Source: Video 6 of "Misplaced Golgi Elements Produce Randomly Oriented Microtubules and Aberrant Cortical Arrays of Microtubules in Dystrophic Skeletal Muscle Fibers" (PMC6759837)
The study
The authors compare microtubules and Golgi elements (small stacks of Golgi cisternae) in muscle fibers of wild-type mice and of mdx mice, which lack dystrophin and model Duchenne muscular dystrophy. They use live imaging of tagged microtubule markers and staining of fixed fibers.

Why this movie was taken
It is the wild-type EB3-GFP recording, to be compared with an mdx one. It shows a single live fiber isolated from the flexor digitorum brevis muscle, after electroporation of the plasmid into the muscle. Green is EB3-GFP, a protein that sits on the plus ends of growing microtubules and detaches from shrinking ones. The paper says that background striations are inherent to EB3-GFP expression. Single panel, confocal, 37°C; the fiber's long axis runs along the long side of the image. The printed clock runs from 0 to about 121 s; this file has 95 frames, so about 1.3 s apart (the paper states acquisition at 93 frames per minute). Scale bar 7.5 µm.

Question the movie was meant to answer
Where do microtubules grow in a wild-type fiber, in which directions and at what speed, and does the pattern change over two minutes?

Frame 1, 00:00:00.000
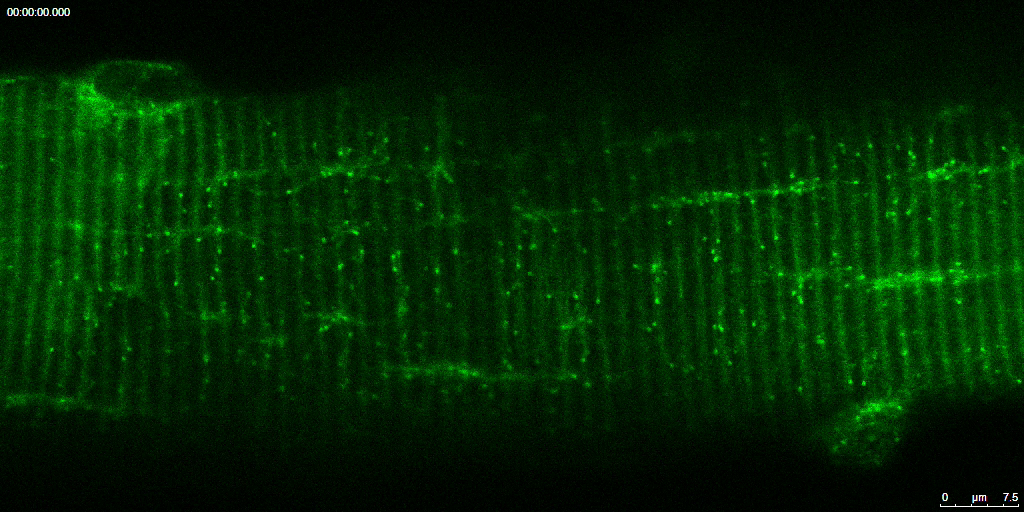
This skeletal muscle fiber is one long multinucleate cell packed with contractile sarcomeres, and its microtubules form a grid of longitudinal and transverse tracks beneath the surface. Muscle fibers lack a single central centrosome; earlier work places microtubule nucleation at the nuclear envelopes and at Golgi elements scattered through the fiber. Each microtubule grows by adding tubulin at its plus end, where EB3 binds the newly added, GTP-like lattice and falls off when growth stops. Dystrophin, present in this wild-type fiber, is thought to help organize the grid at the membrane, so the recording sets the normal baseline for mdx.

Growth appears to be under way throughout the fiber, since small EB3 puncta are dispersed across it rather than radiating from one center. Many puncta lie in rows along transverse bands, whose spacing of nearly 2 µm fits the sarcomere repeat; the diffuse bands themselves are EB3-GFP background. Others crowd into longitudinal streaks, probably microtubule bundles carrying many plus ends or some EB3 along their lattice. At the fiber edge, EB3 surrounds a dark, oval, probable nucleus and gathers in a second perinuclear-looking bulge, consistent with nucleation there. A still image cannot separate moving tips from static EB3, so direction and speed await the next frames.

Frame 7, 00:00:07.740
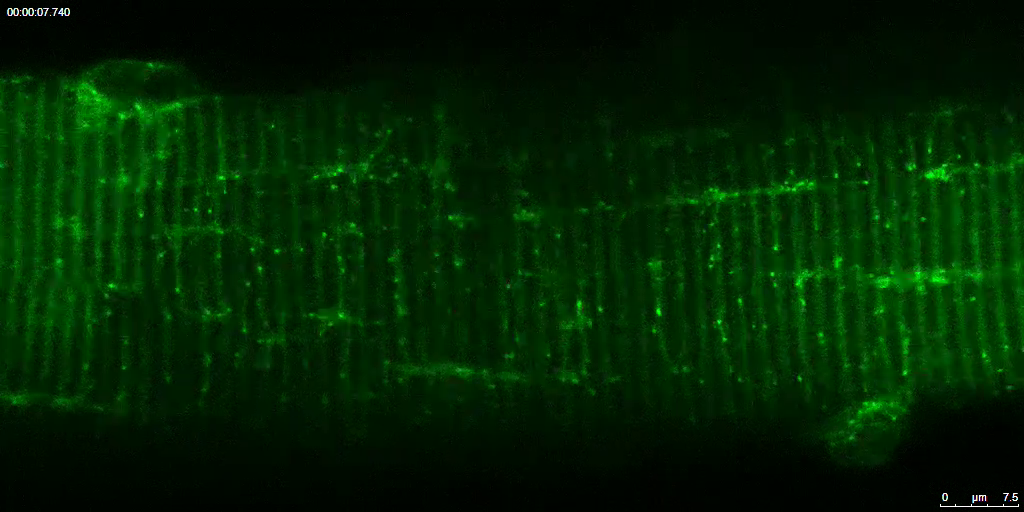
Microtubules are growing along both axes of the grid while the grid itself stays in place. The longitudinal streaks, the transverse rows and the perinuclear EB3 hold their positions, yet the individual puncta within and between them change places, as expected when EB3 rides on growing tips and is released when growth stops. One isolated tip, lying just beyond the end of a longitudinal streak in the half of the fiber with the lower nucleus, advances steadily away from it by about 1 µm in 7.7 s, close to the typical 0.11 µm/s of the tips that can be followed. Growth is not symmetric across the fiber: on the transverse bands 43 tips move toward the edge that bears the lower nucleus and 25 the other way, while longitudinal tips are more nearly balanced (22 and 16).

The persistent streaks are probably bundles continually resupplied with new plus ends. Beside the lower nucleus, a line of puncta becomes clearer along a transverse band. One of its tips grows away from the nucleus and another toward it, so this row mixes microtubules of opposite polarity and is not simply outgrowth from the envelope.

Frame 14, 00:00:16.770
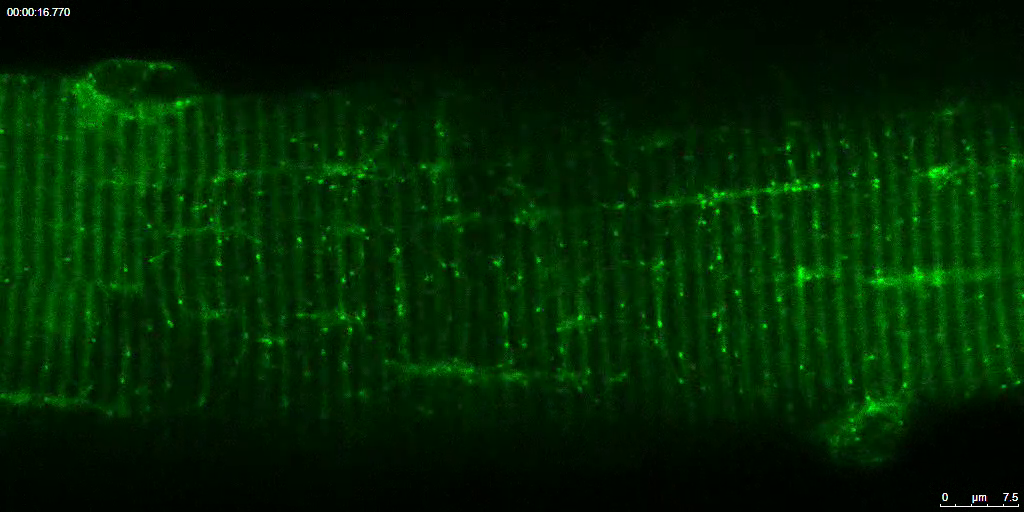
Microtubules keep extending in both directions of the grid, at roughly 0.1 µm/s, while the bundles hold their positions. The isolated tip beyond the longitudinal streak advances another 1 µm or so in 9 s, so EB3 has stayed on one growing end for over 15 s. On a transverse band in the same half of the fiber, two puncta about 2 µm apart creep the same way, toward the fiber edge that bears the lower nucleus. They follow the majority: 55 transverse tips grow that way and 20 the opposite way, so transverse microtubules probably share a polarity in much of the fiber.

In the row beside that nucleus, two tips now grow toward it at about 0.12 µm/s while a third keeps growing away, so microtubules arrive at this nucleus as well as, possibly, leaving it.

EB3 clusters persist where longitudinal and transverse tracks meet, although puncta on the adjoining transverse arm fade. These crossings could be Golgi-associated nucleation sites, but without a Golgi marker stable bundle EB3 remains possible.

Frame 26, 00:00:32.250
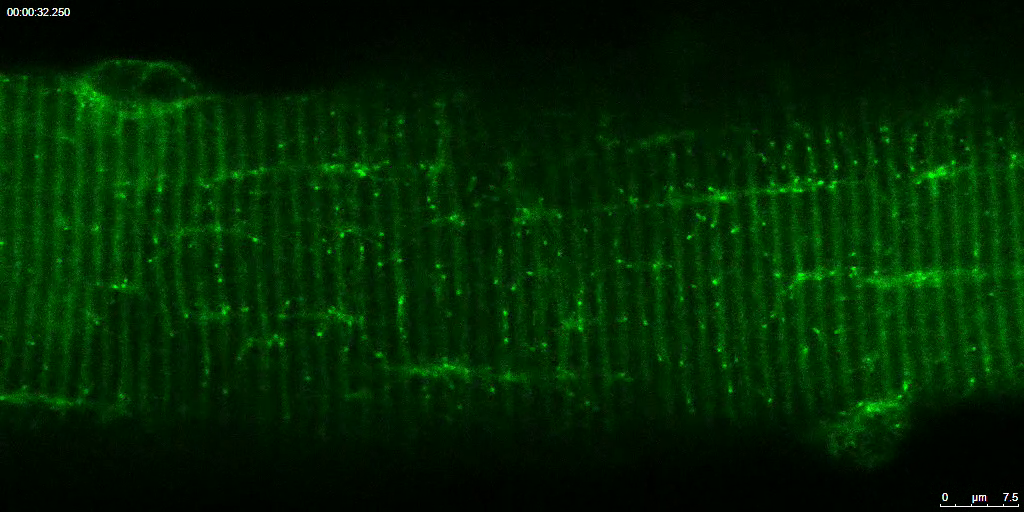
Growth continues at established sites, and the new tips mostly reuse them rather than forming new centers. At the far end of the long bundle on the lower-nucleus side, one tip advances steadily by about 1.9 µm at 0.12 µm/s, while another grows about 2 µm the opposite way, from beyond the bundle toward that same end. The bundle tracks therefore carry microtubules of both polarities. Its previously near-continuous EB3 separates into distinct puncta, which favors many growing tips in a bundle over uniform lattice binding.

Beside this bundle, tips occupy neighboring transverse bands: on the lower-nucleus side they move away from the bundle, while on its other side most approach it, so the same cross-fiber direction prevails on both sides.

At a grid crossing nearer the fiber's midline, tips move into the gap toward the next longitudinal bundle, while others follow a faint line that extends obliquely the other way. Tips leave the crossing and none is seen to enter it, which fits local nucleation, perhaps at a Golgi element, although starts hidden in the bright cluster cannot be seen.

The row beside the lower nucleus thins, but one of its tips grows nearly 2 µm further toward the nucleus and is close to its border at the end.

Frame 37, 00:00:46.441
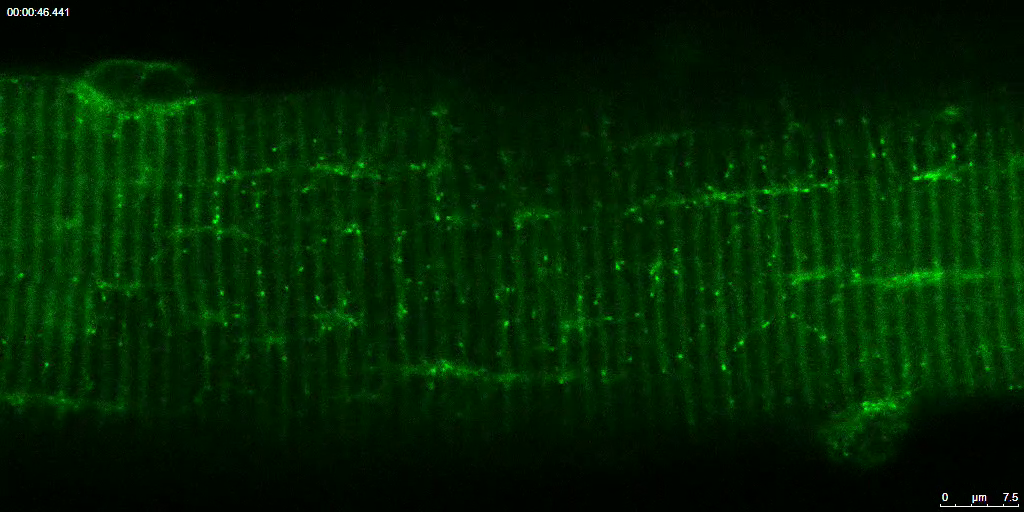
Some microtubules in this wild-type fiber also grow obliquely, so my description of growth along only two axes was too narrow. Between the longitudinal bundle and the lower nucleus, EB3 puncta cross several sarcomeres on two diverging arms. On the arm farther from the nucleus, one tip moves away from the meeting point, toward the fiber edge, by about 1.4 µm in 13 s, or roughly 0.11 µm/s. One bright punctum on the same path does not move at all, so not every EB3 spot is a growing tip. On the other arm, puncta shift back toward the meeting point by up to about 1 µm. Both arms thus grow in the same general direction along the fiber, toward the upper-nucleus half, which argues for microtubules that cross here rather than a common nucleation site.

In the other half of the fiber, a longitudinal streak gives way to a compact cluster with short arms at a grid crossing. Two tips leave it in different directions at 0.11–0.13 µm/s and travel 1.6–1.8 µm, consistent with local nucleation, perhaps at a Golgi element, although a few other tips grow into it. The main bundles persist while puncta on neighboring transverse bands turn over.

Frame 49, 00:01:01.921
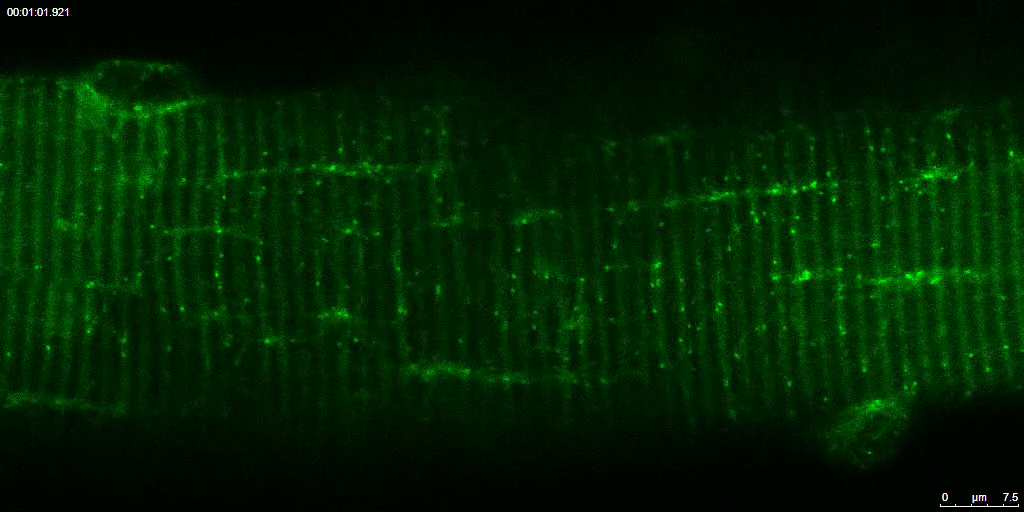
The oblique growth thins out, while the longitudinal bundles endure and remain active. On the arm farther from the lower nucleus, the leading EB3 tip grows another 1.2–1.3 µm toward the fiber edge and is still advancing at the end, so this single growth run has lasted about 28 s. The other puncta scatter and the second arm fades, so growth there probably paused, ended or left the focal plane.

Meanwhile, a short streak near the opposite edge sends tips about 1 µm each into the gap at 0.08–0.10 µm/s, one toward the neighboring long bundle and one angling toward the midline. Four tips leave this streak and one enters it. In the midline bundle near the nucleus, diffuse EB3 sharpens into clusters that stay in place for several seconds. These are not single advancing tips. More tips leave them than arrive, so they are probably places where ends start, perhaps at Golgi elements, with some EB3 held on bundled lattice. Puncta also line a transverse band at this bundle's gap, and the clearest of them grows toward the nucleus edge at 0.1 µm/s. The grid therefore keeps its layout while individual growth runs, many lasting 10–30 s, come and go on it.

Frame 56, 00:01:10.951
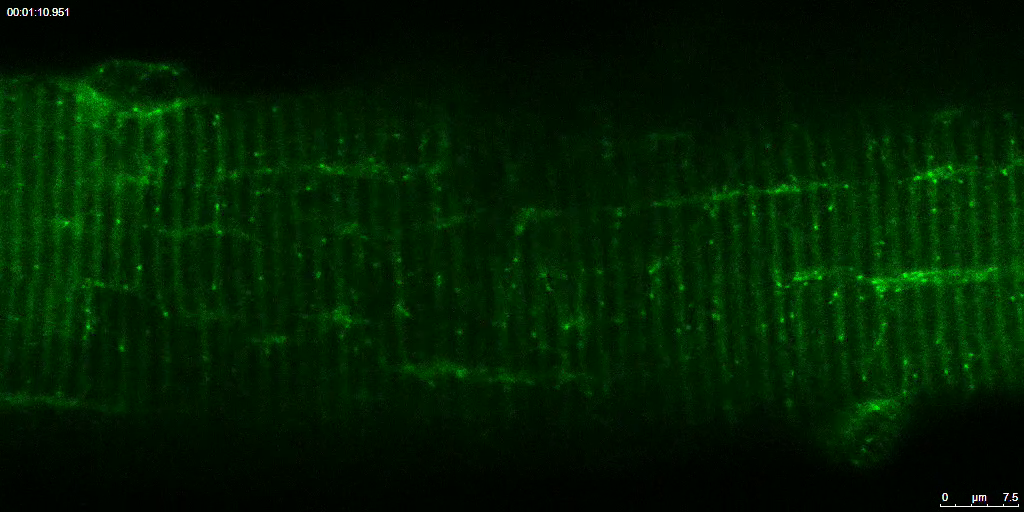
Microtubule growth in this fiber is redistributing along the existing bundles. In the midline bundle beside the lower nucleus, the segment beyond the gap changes from separate EB3 clusters to a nearly continuous streak over about 5–6 s, while the cluster on the other side of the gap loosens into smaller puncta. Tips on the segment's gap side grow toward and into the gap, while those farther along it grow the other way, so ends diverge from the middle of the segment. That fits starts within it, although opposed bundled microtubules would look similar. Elsewhere in the middle of the fiber, puncta and the diffuse bands dim together, probably a small focus shift rather than a loss of growth.

Where this segment meets the gap, puncta gather on the side facing the nucleus, and a faint oblique line appears between there and the nucleus late in the interval. Its clearest punctum moves toward the nucleus at about 0.12 µm/s.

Near the opposite edge, a faint EB3 line now spans much of the gap between the short streak and the long bundle. One tip grows out of the streak and another out of the bundle's end, so the gap is bridged from both sides.

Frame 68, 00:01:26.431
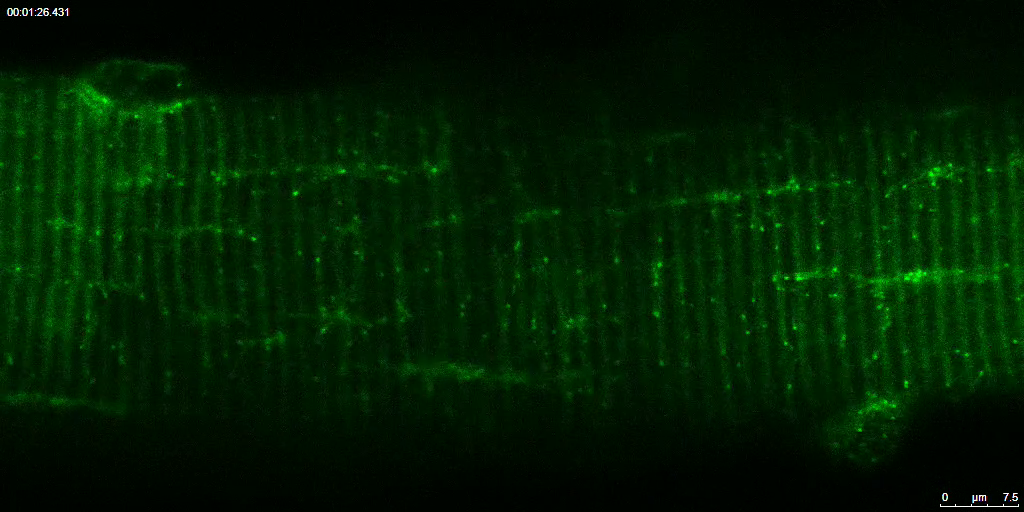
Microtubule growth keeps shifting within lasting bundles, and the midline bundle beside the lower nucleus breaks up again into fewer puncta. EB3 fades along much of that segment while a compact cluster partway along it stays bright and in place for about 15 s. A single growing tip would have moved 1.5 µm, and five tips are seen to leave this cluster against one that enters, so it is probably a site where ends repeatedly start, perhaps at a Golgi element. Across the gap, the neighboring segment sharpens again into puncta.

The faint oblique line toward the nucleus breaks up, leaving puncta along a transverse band next to the bundle. They do move, but in opposite directions: one grows about 1.4 µm toward the nucleus while two others grow toward the bundle, so the track carries both polarities.

Near the opposite edge, the tip from the long bundle grows about 1.3 µm further into the gap and then is lost, and the line across the gap does not last. The short streak instead has an oblique arm angling toward the midline. Two tips follow one another outward along it by 1.6–1.8 µm at 0.10–0.11 µm/s, which shows directly that this streak sends out successive microtubules.

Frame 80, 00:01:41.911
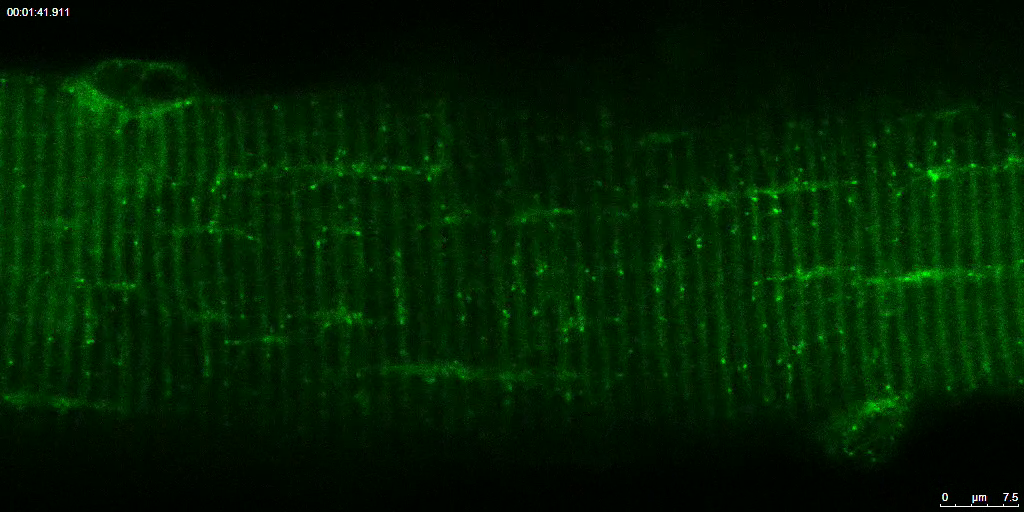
Microtubules keep growing along both axes, and transverse tracks are especially active in the half of the fiber bearing the upper nucleus, while the longitudinal bundles persist. EB3 puncta join into a row nearly 9 µm long on one transverse band near the end of the lower long bundle, a band that carried a similar row at about 25–40 s. A shorter transverse arm appears where the upper long streak begins. Both rows hold several tips at once, and these move in both directions, so they are shared tracks of mixed polarity rather than one long growth.

Near the opposite edge, the oblique arm angling toward the midline disappears within about 3–4 s, although its leading tip can be followed a little further. The cluster it left stays in place, with puncta and short arms pointing in changing directions. Five tips leave it and one enters, which strengthens the case for local nucleation, perhaps at a Golgi element.

In the midline bundle, the compact EB3 cluster stays put but elongates. Beyond the gap, a single tip grows steadily out of the bundle's former end, about 2 µm away from the gap at 0.11 µm/s, with a second tip behind it. The transverse row beside this bundle disperses, so growth there was again brief.

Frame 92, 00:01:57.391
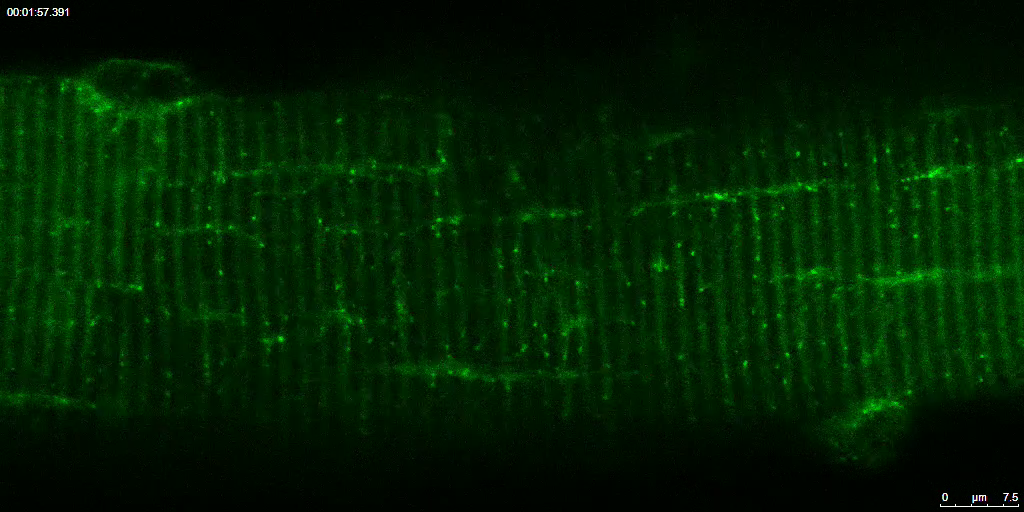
Microtubule growth now runs about equally along the two axes, with the clearest change on a longitudinal track. The cluster near the edge opposite the lower nucleus loosens over about 8 s into a beaded arm reaching some 2–3 µm into the gap toward the neighboring long bundle, and the arm is still there at the end. Its beads are separate tips: three follow one another away from the cluster at about 0.07–0.10 µm/s, while another tip grows toward the arm from the gap. Five tips leave the cluster and none enters. Because this cluster has sent out tips in changing directions, local nucleation remains the best reading, though Golgi involvement is untested.

The long bundle itself becomes more continuous, and EB3 fills its far end toward the upper-nucleus half of the fiber, probably from new tips. In that half, the long transverse row thins into scattered puncta, although at least one tip keeps growing within it, and a short longitudinal streak condenses into a compact cluster with short arms. The midline bundle loses distinct puncta but persists as diffuse EB3, which may partly be lattice-bound.

After nearly two minutes, the grid is essentially unchanged while its growing ends keep turning over. Longitudinal tips still grow equally both ways (36 and 32), but transverse tips still favor the edge bearing the lower nucleus (53 against 16).

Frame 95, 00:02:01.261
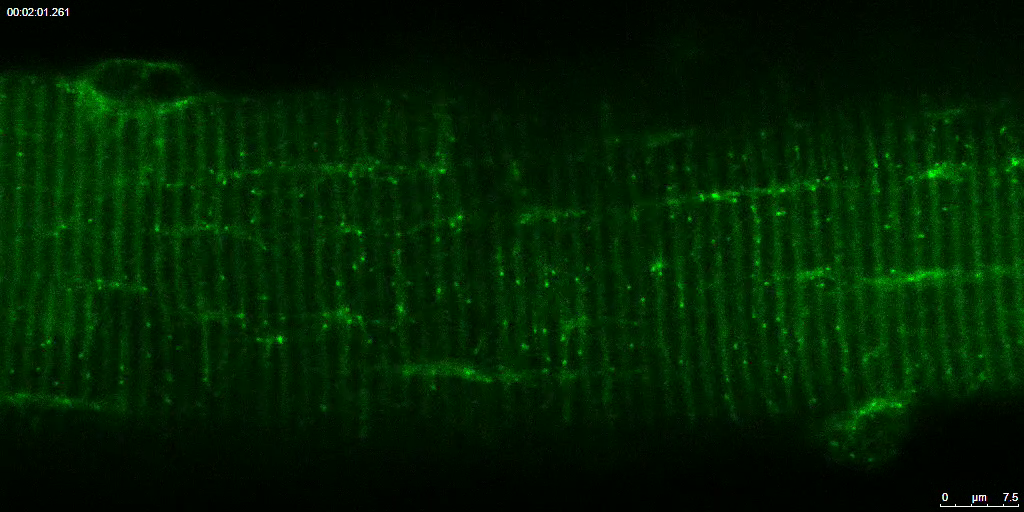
Over the last four seconds the microtubules rebalance growth locally, and the grid does not change. The beaded arm at the cluster near the edge opposite the lower nucleus thins. Its outermost EB3 puncta disappear, but the tips behind them keep moving away from the cluster at about 0.1 µm/s, so the arm shortens because its leading ends stopped growing or left focus, and not because growth turned inward. The cluster stays put and spreads into short arms on its other side, still consistent with a nucleation site.

The long bundle also loses EB3 at its far end, so the filling seen there was brief, while the midline bundle and the compact cluster in the upper-nucleus half persist.

Over two minutes, this wild-type fiber grows microtubules throughout, mostly along transverse and longitudinal tracks with many oblique runs, at about 0.1 µm/s. Longitudinal growth is balanced between the two directions, whereas transverse growth favors the edge bearing the lower nucleus by more than two to one. Runs that can be followed typically last 10–30 s, and the pattern turns over on that scale without visible reorganization.

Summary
In this wild-type muscle fiber, microtubules grow from many dispersed places rather than one center, and growth mostly reuses a lasting grid. Several longitudinal bundles and two EB3-rich perinuclear regions, one around a clear dark nucleus and one in a probable nuclear bulge, are recognizable from 0 to 121 s. EB3 tips come and go along them and on transverse bands at the 1.9 µm sarcomere spacing. An isolated tip grew about 2.7 µm along the fiber by 26 s. One oblique tip between a bundle and the lower nucleus grew from about 34 to 68 s. A transverse row that was dense at 25–40 s re-formed near 102 s. A cluster near the opposite edge repeatedly sent out tips, including a longitudinal arm near 117 s that thinned by 121 s as its leading puncta were lost. Followed runs typically last 10–30 s, the longest over a minute, while the tracks outlast them. Around 65–85 s the middle of the fiber dims with its background, probably a focus shift, so fewer tips are seen there.

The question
The movie answers this well. Location: tips grow throughout, on longitudinal bundles, on transverse bands and obliquely. Of 857 tip runs followed for at least 9 s, 354 lie within 20° of transverse, 243 within 20° of longitudinal and 260 between. Direction: longitudinal growth is balanced (123 and 120 the two ways), and bundles carry tips of both polarities. Transverse growth is not: 249 runs go toward the edge bearing the lower nucleus and 105 the other way. Speed is about 0.10 µm/s, mostly 0.07–0.13. Crowded bundles hide some tips, so these counts favor isolated ones. Over two minutes, individual sites change but the overall pattern does not. The comparison with mdx needs the other recording; there, tips followed in the same way are rarely transverse (48 of 270) and show no such bias, but that is one fiber against one.

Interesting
1. EB3 is uneven around the nuclei. It stays concentrated at one pole of the upper nucleus and on the fiber-facing side of the lower bulge, where 13 tips grow outward and 5 inward. This could mark polarized nucleation or dense microtubules. The asymmetry is clear, its cause uncertain. Test with pericentrin, γ-tubulin and Golgi markers, and regrowth after nocodazole washout.

2. Transverse bands differ in use and in polarity. Some carry up to a dozen runs while neighbors carry none, and in 19 of 27 repeatedly used stretches every run goes the same way. Stable microtubules may guide new tips there, or one nucleation site may feed each stretch; uneven focus may explain some empty bands. I am fairly sure of the shared polarity. Test with two-color imaging of EB3 and tubulin, in z-stacks, and in more fibers.

3. Most compact clusters, many at grid crossings, act as sources. Around thirteen of them, 143 tips grow away and 54 toward, whereas other places show no excess (1062 and 1166). Microtubule intersections in these fibers have been identified as nucleation sites in earlier work (PMC10171867), so Golgi-linked nucleation is likely, although tips emerging from hidden bundled microtubules would look similar. Test with a live Golgi marker, faster imaging and local photoablation of a cluster.

